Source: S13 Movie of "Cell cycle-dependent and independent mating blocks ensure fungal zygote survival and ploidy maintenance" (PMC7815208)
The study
The authors starve Schizosaccharomyces pombe of nitrogen so that haploid cells (gametes) of opposite mating type pair and fuse into zygotes. They film mutants lacking the meiotic regulators Mei3, Pat1 and/or Mei2 to test what each does in the zygote.

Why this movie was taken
It compares zygotes with and without Mei2 in cells lacking five nonessential cyclins (cycΔ5), a background used to limit cell cycle progression. Left: mei3Δ pat1Δ mei2Δ cycΔ5, no Mei2. Right: the same deletions, but the mei2 coding sequence replaces mei3 (mei3Δ:mei2ORF, "SMS cycΔ5"), so that Mei2 is made only after gametes fuse. Transmitted light (DIC) only, no fluorescent marker. Cells are on nitrogen-free agarose pads, after some hours of starvation before filming. Printed clock 00:00 to 21:00 h:min, 127 frames, so about 10 min per frame if evenly spaced. Scale bar 5 µm.

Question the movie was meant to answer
How do the cells and zygotes in each panel behave over time (shape, growth, contacts, integrity), and do the two panels differ?

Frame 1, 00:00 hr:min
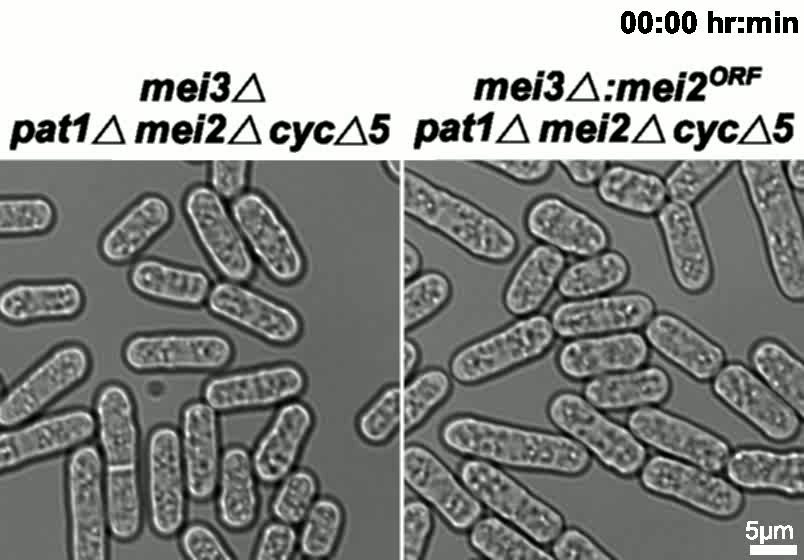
These are haploid fission yeast gametes early in the mating response, still walled, turgid rods. From other work, nitrogen starvation stops proliferation, normally in G1, and switches on mating genes. P and M partners then exchange pheromones, grow toward each other, and locally digest the walls between them to fuse. Fusion combines mating-type factors from both parents, which induces *mei3*. Mei3 inhibits the kinase Pat1, freeing the RNA-binding protein Mei2 to drive meiosis and sporulation.

Here Mei3 and Pat1 are absent from both strains. On the right, Mei2 is made from the *mei3* locus, so it should appear only after fusion. Any difference arising in zygotes can therefore be tested as an effect of Mei2, while loss of five cyclins limits cell cycle progression. The question is whether a zygote without Mei2 stops behaving like a gamete or keeps growing and seeking partners.

For now I see no clear zygote, mating projection or spore in either panel. Many cells touch, but each keeps its own outline, so contact is not yet fusion. One left-hand cell carries a complete septum, so some cells are still finishing division. Several right-hand cells are longer, probably not yet divided, a difference that precedes any zygotic Mei2.

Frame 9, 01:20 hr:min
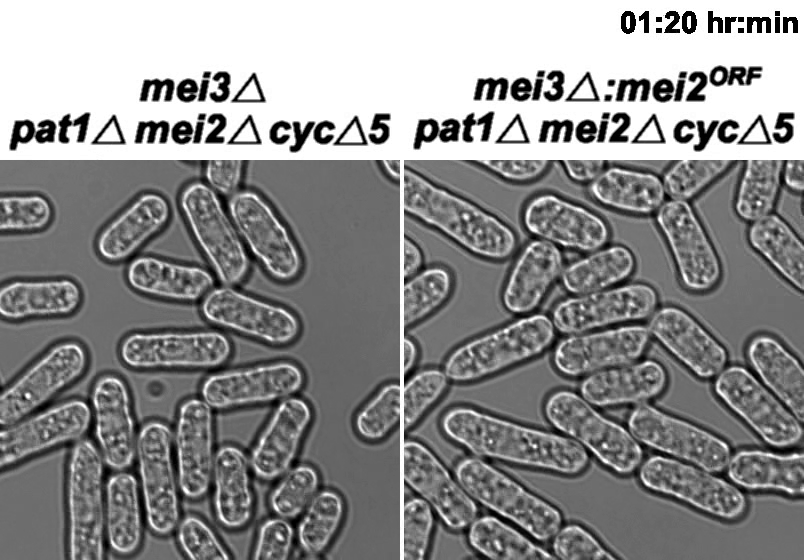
Some cells are still completing the divisions that come before mating, and no pair has fused. On the left, the septated cell splits within the first ten minutes. On the right, the long cell at the upper edge shows a septum by 00:40 and has become two daughters, hinged at an angle, by 01:20. That supports my guess that it was undivided, though other long right-hand cells still show no septum.

In fission yeast generally, glucanases digest the primary septum and the wall around it, and turgor then bulges the flat new ends outward. The abrupt split and rounded new ends fit this. Dividing without nitrogen yields shorter cells, and losing five cyclins evidently does not block this last step, probably because the essential cyclin Cdc13 remains.

Most cells barely change length, but from about 01:00 a few right-hand cells begin to taper at the end that faces a neighbour. This is probably the first sign of courtship, with growth focused where partners nearly touch. With no zygotes yet, none of this tells us anything about Mei2.

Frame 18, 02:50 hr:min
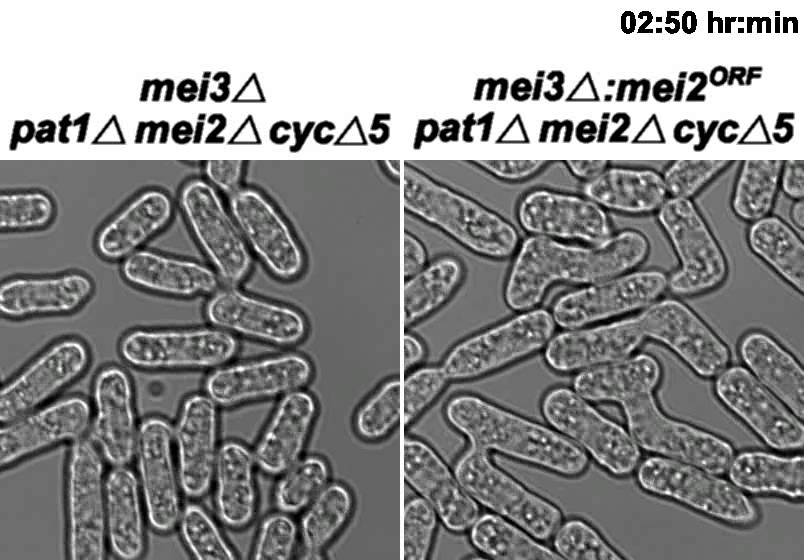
Fission yeast gametes on the right are now fusing, so these are the first zygotes in which *mei2* should be expressed. At least three neighbouring pairs, probably four, lose the boundary between partners. The uppermost pair reaches across its gap by 01:50, and its neck then widens until both cells share one bent outline by 02:50. From other work, a formin-built actin focus delivers glucanases to the contact site, cutting a small pore. Wall remodelling then enlarges it, and turgor probably helps round out the neck.

One long right-hand cell sends a side projection to a partner and appears joined to it without first septating. Elongated cells are therefore not simply waiting to divide, which weakens my earlier guess.

Left-hand gametes extend some tips slightly, but I see no clear fusion. This lag precedes zygotic Mei2, so it probably reflects partner availability or starvation timing. Neither panel yet shows what Mei2 does after fusion.

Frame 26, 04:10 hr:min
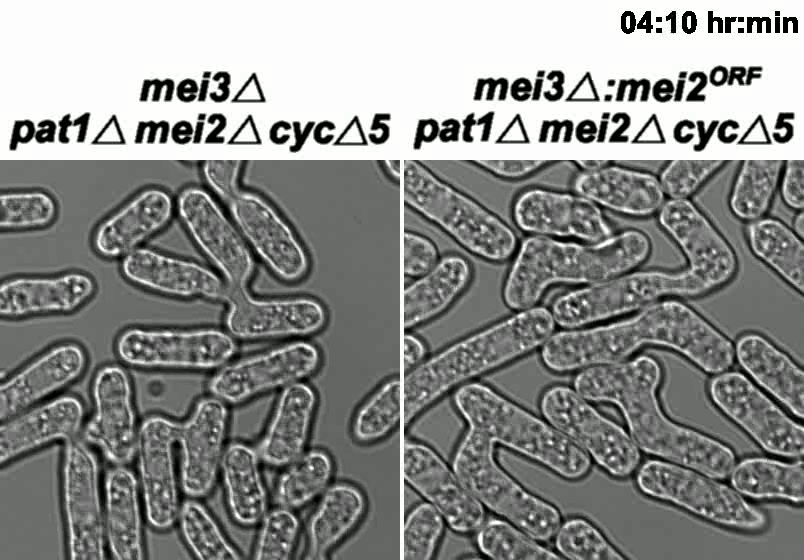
Left-hand gametes are now fusing, so zygotes without Mei2 exist too. The long upper cell joins its lower neighbour through a narrow neck by about 03:30, and two side-by-side cells bridge near their tips by 04:10. The left panel's lag was therefore a delay of roughly an hour, not a mating defect, as expected since Mei2 is absent from both gamete types.

Fusion also continues on the right. The bent cell's tip merges with the straight cell beside it, and an end-to-end pair loses its waist to become one long rod, probably as wall remodelling widens the fusion pore.

Some left-hand gametes are still courting: one narrows a tip toward the new zygote's neck, and another bulges sideways toward a neighbouring contact. They may be tracking pheromone from these cells, but I see no third-partner fusion. The older right-hand zygotes have sent out no new projection, though just over an hour is too short to credit Mei2.

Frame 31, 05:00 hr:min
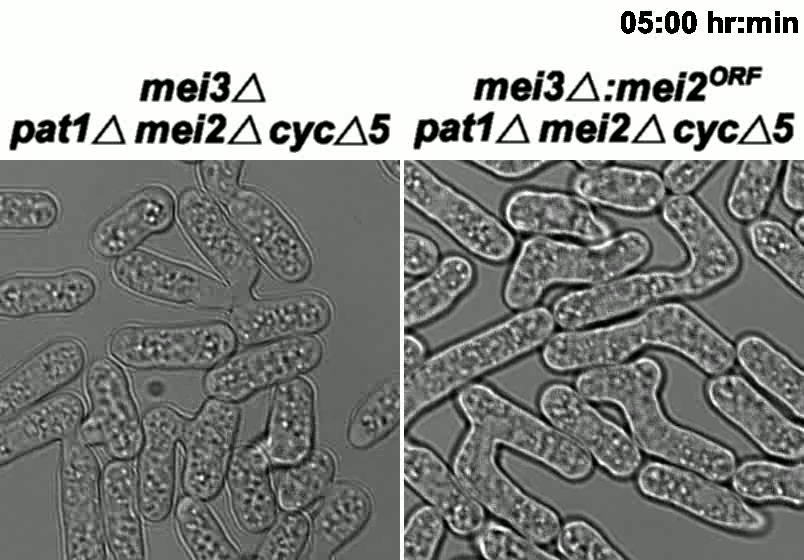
Left-hand gametes next to joined pairs are now reaching the fusion sites, which is where a zygote that fails to stop mating would be exposed. The narrowed tip of the gamete beside the upper zygote meets that zygote's neck by 04:40. At 05:00, with the walls in focus, no wall crosses the contact, although walls between merely touching neighbours still show as lines, and a granule-free zone runs from the tip into the neck. This is probably a third-partner fusion. The gamete with a side bulge pushes it further toward the corner where two neighbours meet; those two now look like a joined pair, but the bulge still appears closed. Another pair, at the top edge, also seems joined through a narrow waist.

Both projections point at fusion sites, probably because pheromone release and wall remodelling were concentrated there. A residual signal and an unfinished fusion site could explain this, so the zygotes themselves need not be courting.

The side-by-side left-hand pair keeps its bridge. Its apparent swelling at 05:00 is a focus change.

Right-hand zygotes hold their bent outlines without new projections or spores. That fits Mei2 arresting mating, but left-hand zygotes have not clearly regrown either, so one probable extra fusion is the only hint of a difference.

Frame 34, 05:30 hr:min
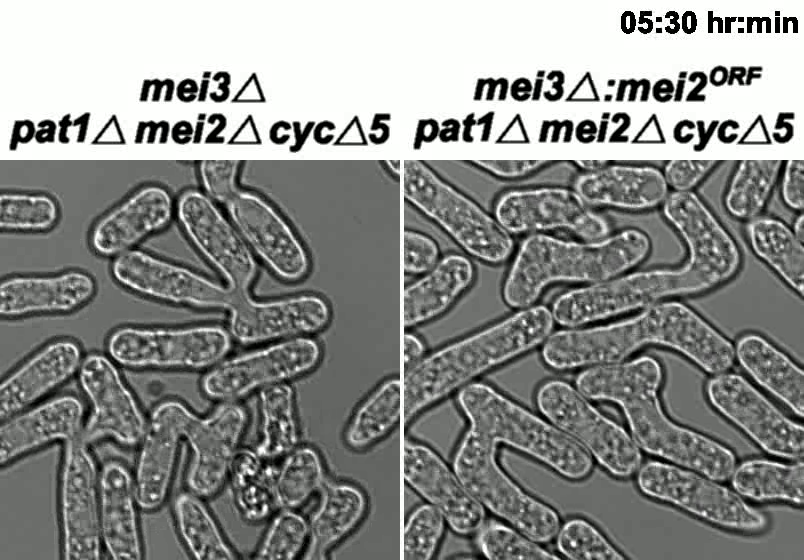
Two touching left-hand gametes burst together between 05:00 and 05:10, while their neighbours stay intact. Both had separate outlines, with a bright spot at their contact. Both then shrink, wrinkle and turn coarsely granular, as expected when turgor is lost and cytoplasm leaks out. Simultaneous collapse centred on that contact suggests that wall digestion for fusion breached the outside, or opened one partner's wall before its membrane could join the other's. In other work, a poorly focused fusion site makes many pairs lyse instead of fusing (PMC9671092). I cannot tell whether they fused briefly first. The gametes of both strains lack Mei2, so one lysed pair says little about its role.

The third arm of the upper left-hand zygote still runs into the neck with no wall between them, as expected if a zygote without Mei2 can take in another partner. The side-bulged cell still points at its neighbours' junction, without clear opening.

Right-hand zygotes keep their outlines and show no new projection or lysis. Beside one of them, a rounded right-hand gamete, which should lack Mei2, is pushing out a narrow tip, and another lengthens into open space. Mating growth is therefore still possible on that side, just not seen in the zygotes.

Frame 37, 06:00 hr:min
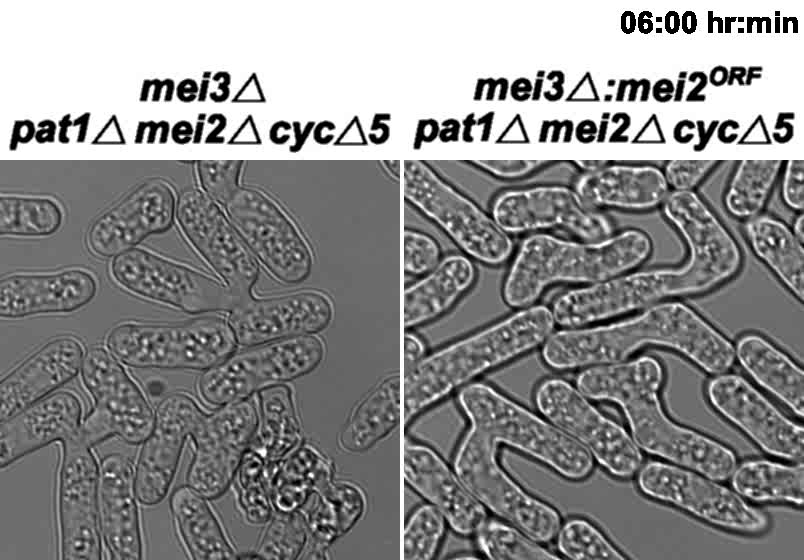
A second pair of left-hand cells loses its integrity, beside the pair that burst earlier. The round cell and its lower partner, which probably already shared a bridge, are still smooth at 05:50, but both are wrinkled and coarsely granular by 06:00. If they were joined, a single breach would drain turgor from both, which explains the shared collapse. One possibility is that this zygote kept digesting wall without a partner to seal against; damage from the dead neighbours is another, and the frames do not decide.

The third arm of the upper zygote stays open to its neck: both side walls run into the zygote, and only a short stub of wall remains at the lower edge. A granule-free zone fills the junction, perhaps where fusion actin and vesicles exclude organelles. The side-bulged gamete has also opened into its neighbours' corner: the line that closed its tip at 05:10 is gone by 05:40, a probable second case.

Right-hand zygotes remain intact, without new projections. The panels are beginning to separate, but the numbers are small. The broader left-hand outlines are a focus change, not growth.

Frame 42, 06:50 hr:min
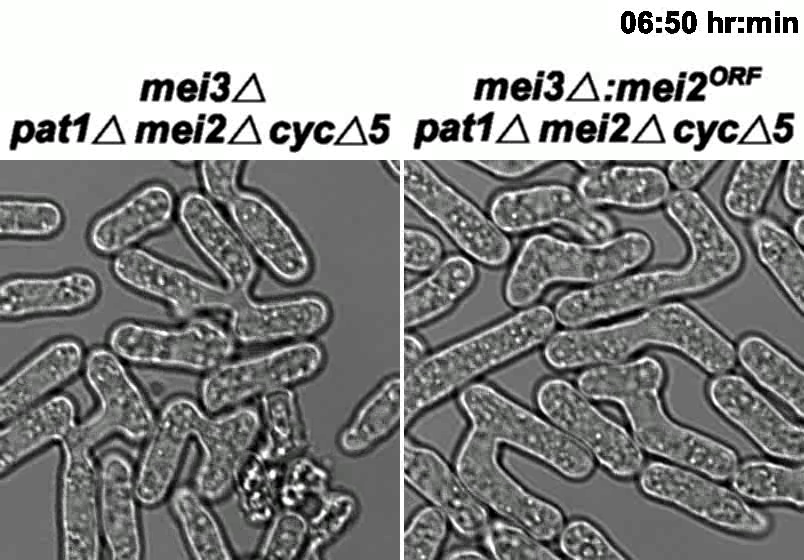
The upper left-hand zygote, which appears to have taken in a third gamete, is now growing again. By 06:20 its wall runs nearly flat from the third arm to the neck; from about 06:30 that edge pushes out as a blunt corner, which reaches toward the cell below by 06:50. That cell has raised a shoulder near its facing end, so the two are probably courting. This is the first good sign that a zygote without Mei2 polarizes growth itself, which weakens my earlier idea that residual signal at fusion sites was enough. I see no opening between them.

Sharper focus supports both probable third-partner fusions: the third arm runs openly into the upper neck, and the side-bulged cell is continuous with its neighbours' corner. The side-by-side zygote has an angular outer shoulder, possibly another growth site, although it barely advances here.

Right-hand zygotes keep their shapes for another 50 minutes, without projections, lysis or spores. That fits Mei2 suppressing re-mating, though different partner geometry could contribute.

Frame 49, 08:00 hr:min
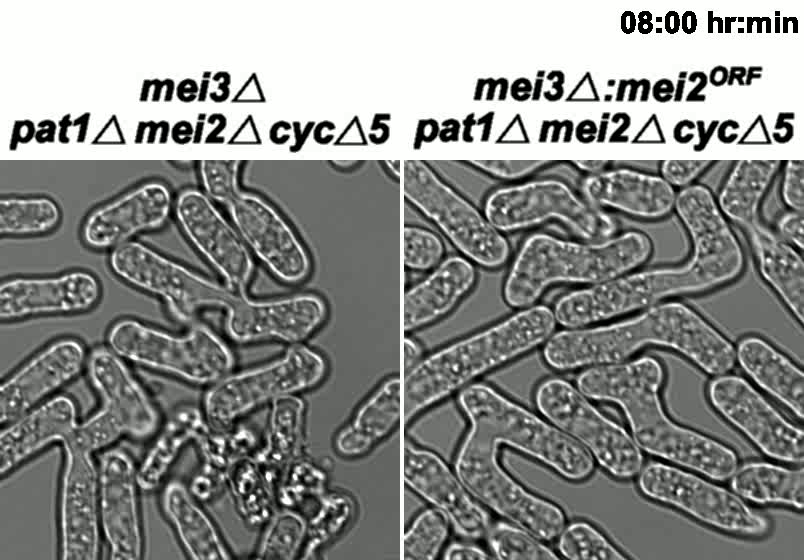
The side-by-side left-hand zygote bursts between 07:00 and 07:10. Both arms shrink and turn coarsely granular in the same frame, as expected if they share one cytoplasm and lose turgor through one breach. The outer arm, which carried the angular shoulder, then breaks up most. Lytic wall digestion at a growth site with no partner to seal against would explain this, though contact with the dead cells could also have weakened the wall.

The upper left-hand zygote and the cell below it keep courting: the cell's shoulder becomes a distinct projection that meets the zygote's corner by about 07:40. The contact looks granule-poor, but I cannot confirm an opening. Another neighbour raises a bump toward the same zygote's far arm by 08:00, so this zygote probably still attracts partners, perhaps through continued pheromone production.

Right-hand zygotes stay intact, without projections or spores. Two gametes near the upper edge now taper into a neck and may have fused. They are the sisters that separated at 01:20, so if they mate, this strain probably switches mating type, as homothallic fission yeast do. New mating beside quiet zygotes is consistent with a Mei2 block that acts only after fusion.

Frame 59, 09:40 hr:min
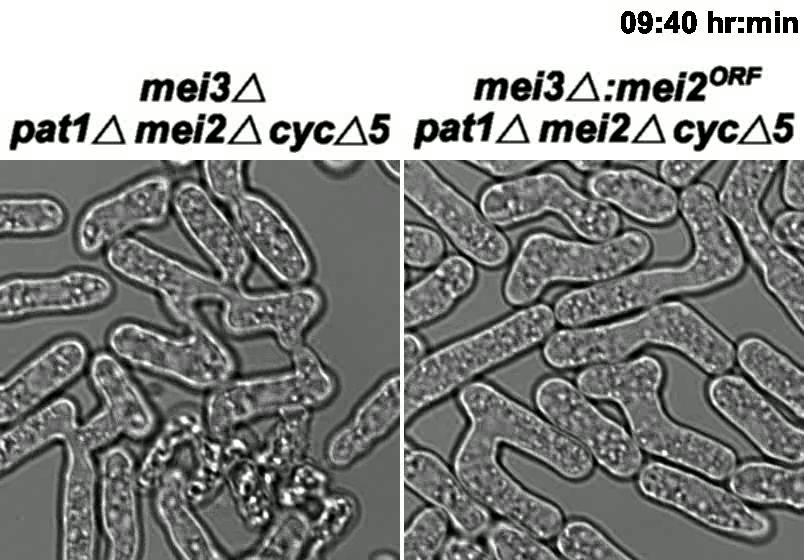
The upper left-hand zygote keeps mating at more than one site, the strongest evidence yet that fusion without Mei2 does not end gamete behaviour. Its lower corner and the neighbour's projection now form a granule-poor bridge; the wall between them fades from about 08:50, so this is probably a fourth cell joining. Its far arm also pushes out a point toward the other neighbour's bump. They touch by about 08:30 and lengthen into a narrow neck by 09:40, though I cannot confirm that this one is open.

The three-armed zygote suffers a sudden, survivable injury at 08:10. All three arms turn coarser in one frame, and the downward arm narrows by about a tenth, while touching neighbours do not change. The granules then slowly even out but the width stays reduced. Probably some turgor and fluid escaped through a small breach that resealed, and the shared timing shows the arms are connected.

Unmated left-hand cells also extend: one near the left edge gains about 1.5 µm, and another bends its tip toward the zygote's upper end. I see no complete lysis.

On the right, the sister pair now shares a broad outline, supporting fusion. Established zygotes neither grow nor sporulate, so Mei2 appears to stop mating here.

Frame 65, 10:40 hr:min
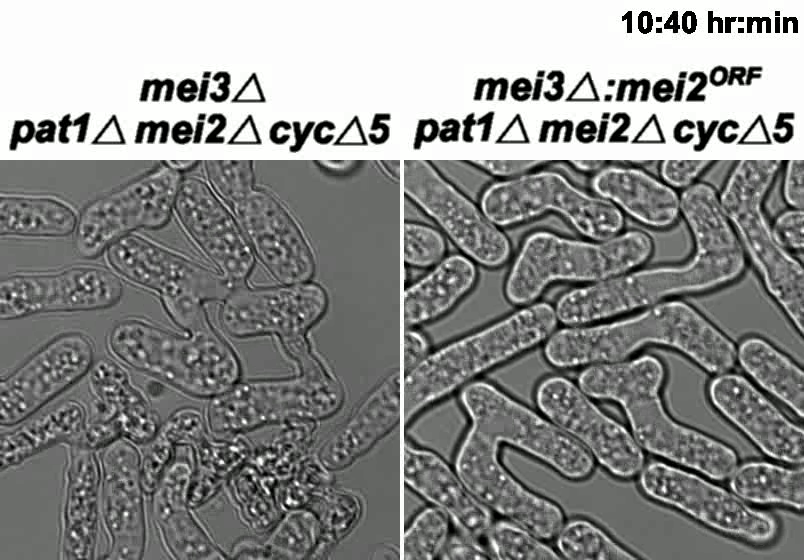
The three-armed left-hand zygote near the dead cells now loses its integrity for good. After the partial shrinkage at 08:10, all three arms have regained fine, even granules by 10:10, but are coarsely granular by 10:20, then wrinkled and shrunken by 10:40. A second shared change within one frame is what a common cytoplasm would produce, so it strengthens my earlier reading that the side-bulged gamete fused into its neighbours' corner. I see no breach site. The same weak spot may have reopened; continued wall digestion in a zygote that has not stopped mating is a likely cause, though its dying neighbours could also contribute.

The upper zygote survives. The neck to the neighbour at its far arm broadens, and by 10:30 both side walls run through with no visible cross-wall, so this is probably a fifth cell joining. The broader left-hand outlines at 10:40 are a focus change, not growth.

Right-hand zygotes remain intact, with no new projections or spores, while an unmated right-hand gamete extends its projection by about 0.6 µm in this hour. That contrast within one strain is what is expected if Mei2 shuts off mating growth only after fusion, and with it the lysis risk.

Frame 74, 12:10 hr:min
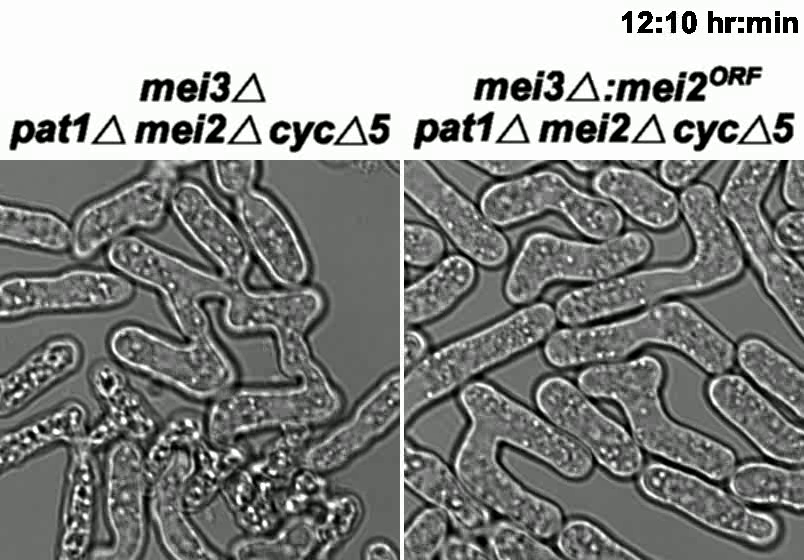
The upper left-hand zygote remains turgid while its added partners become more openly connected, so it now behaves as a branched, probably five-cell syncytium. Both sides of the lower bridge run unbroken into the neighbouring cell, and the far-arm neck likewise shows no cross-wall, which supports my fourth- and fifth-partner readings.

Courtship around it continues. The long unmated cell near the left edge advances its tip by over a micrometre toward the zygote, and the cell above keeps a tapered tip pointed at the zygote's upper end, probably along its pheromone gradient; I see no new fusion there. Another unmated cell grows up between the arms of the dead side-by-side zygote, so lysed neighbours do not stop gamete growth.

Another left-hand cell, above the dead ones, starts shrinking by 11:20 and is coarsely granular by 11:40. Its visible end touches no partner, so lysis need not occur at a fusion site, but the rest lies out of view and I cannot tell whether it was a gamete or zygote.

Right-hand zygotes stay intact and still. No spores are visible some nine hours after the first fusions. The cyclin losses probably contribute: with the meiotic regulators intact, most zygotes lacking these five cyclins end with no spore or only one (PMC4411289).

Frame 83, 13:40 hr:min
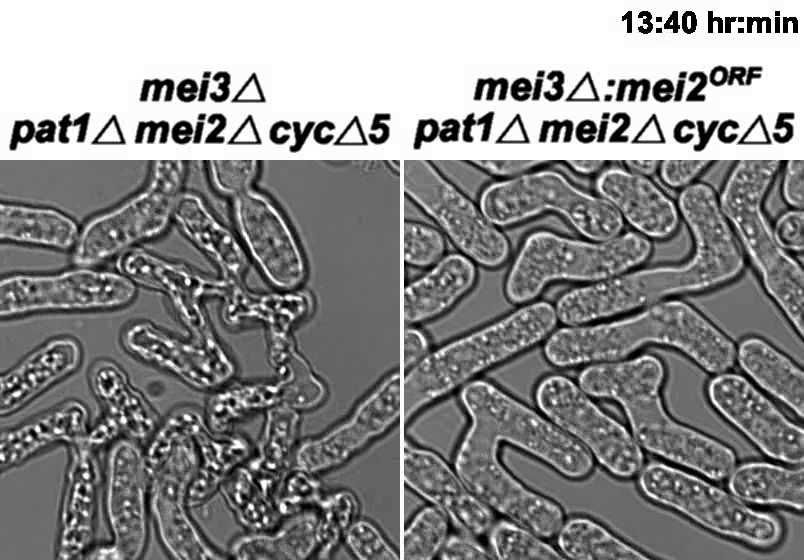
The five-cell left-hand syncytium now dies as one unit, the strongest support so far that its added partners shared cytoplasm. At 12:20 every arm has contracted behind a thickened outline. The fifth partner and the arm leading to it are already wrinkled and coarsely granular, while the fourth partner still looks fuller. By 12:40 all arms have shrunk further, and the fourth becomes more granular by 13:00. That order puts the breach probably at or near the fifth partner, with narrow necks slowing pressure loss elsewhere. A pale lobe left at the fifth partner's corner is probably an emptied wall pocket or leaked material. Neighbours outside the syncytium stay turgid, which argues against damage simply spreading by contact. Each fusion or growth site risks a wall breach, and every join widens what one breach can kill.

Two cells above the dead syncytium survive. One is joined by a narrow waist to a partner at the top edge, an outline continuous for hours. The other, the bent cell, now extends its upper end as a full-width arm to the top edge; this could be growth or a fusion beyond the field.

Right-hand zygotes remain intact, without projections or spores, so the Mei2 contrast in re-mating and survival persists.

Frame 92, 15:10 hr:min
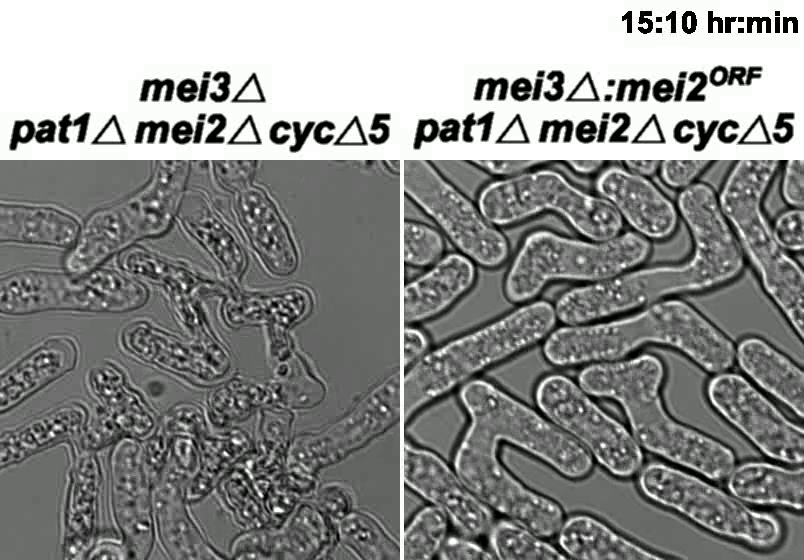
The left-hand pair joined through a waist at the top edge, beside the dead five-cell syncytium, now loses its integrity too. The lower cell is smooth and full at 14:20; at 14:30 it narrows by about a tenth and its outline thickens, and by 15:00 it has pulled away from the dead wall and turned coarsely granular. The partner's outline thickens in the same frame and it is granular by 15:10, as expected if they shared cytoplasm and so were a zygote. Contraction first and granules half an hour later is the order seen in the far arms of the five-cell syncytium, so the breach probably lies away from the lower cell. I see no breach site. Wall digestion in a still-mating zygote is probable, but its lower end lay against dead material, so contact damage remains possible.

Nearby, the long cell near the left edge continues to grow at its tip, by about 1.3 µm since 13:40, and the bent cell above it pushes its lower end further into the gap between neighbours. Polarized growth thus persists after the syncytium's death. The broader left-hand outlines at 15:10 are partly a focus change.

Right-hand zygotes keep their shapes and turgor, without projections or spores, so their mating arrest is now long-lasting.

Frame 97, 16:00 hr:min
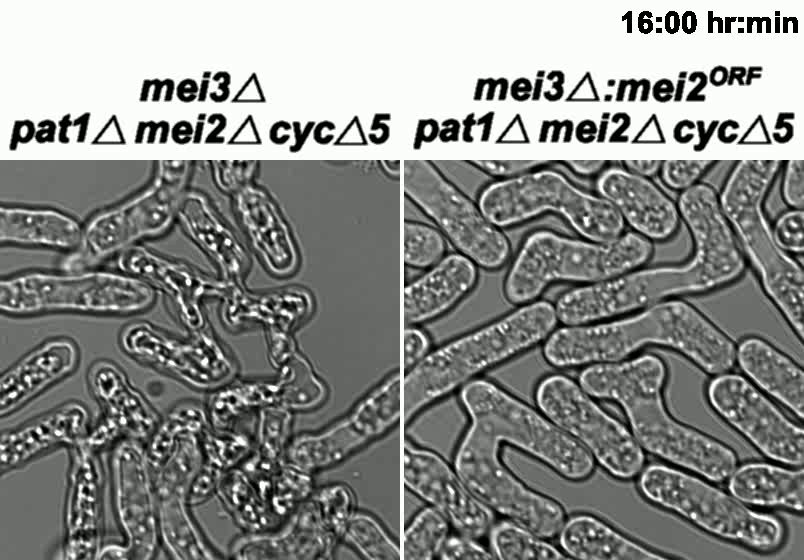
Little changes in the mating outcome over these 50 minutes: I see no clear new lysis and no confirmed fusion. The surviving left-hand gametes keep turgid, smooth outlines beside dead neighbours, so contact with burst cells is not enough to kill them, at least over hours.

The bent cell's lower end, lying between the left-edge cells, appears from 15:30 as a pale, blurred knob where a sharper rim stood before. The focus shifted at the same moment, so this is probably a narrow growing tip now lying out of the focal plane. A small leak is the alternative, but the cell body stays full, which argues against a large breach. The long cell below keeps advancing its tip, by a little over half a micrometre, so polarized growth has not stopped.

The lysed zygotes look more strongly granular because of that focus shift, with no sign of recovery or further collapse.

Right-hand zygotes remain intact, without projections or spores, consistent with a stable Mei2-dependent exit from mating that still has not led to visible sporulation.

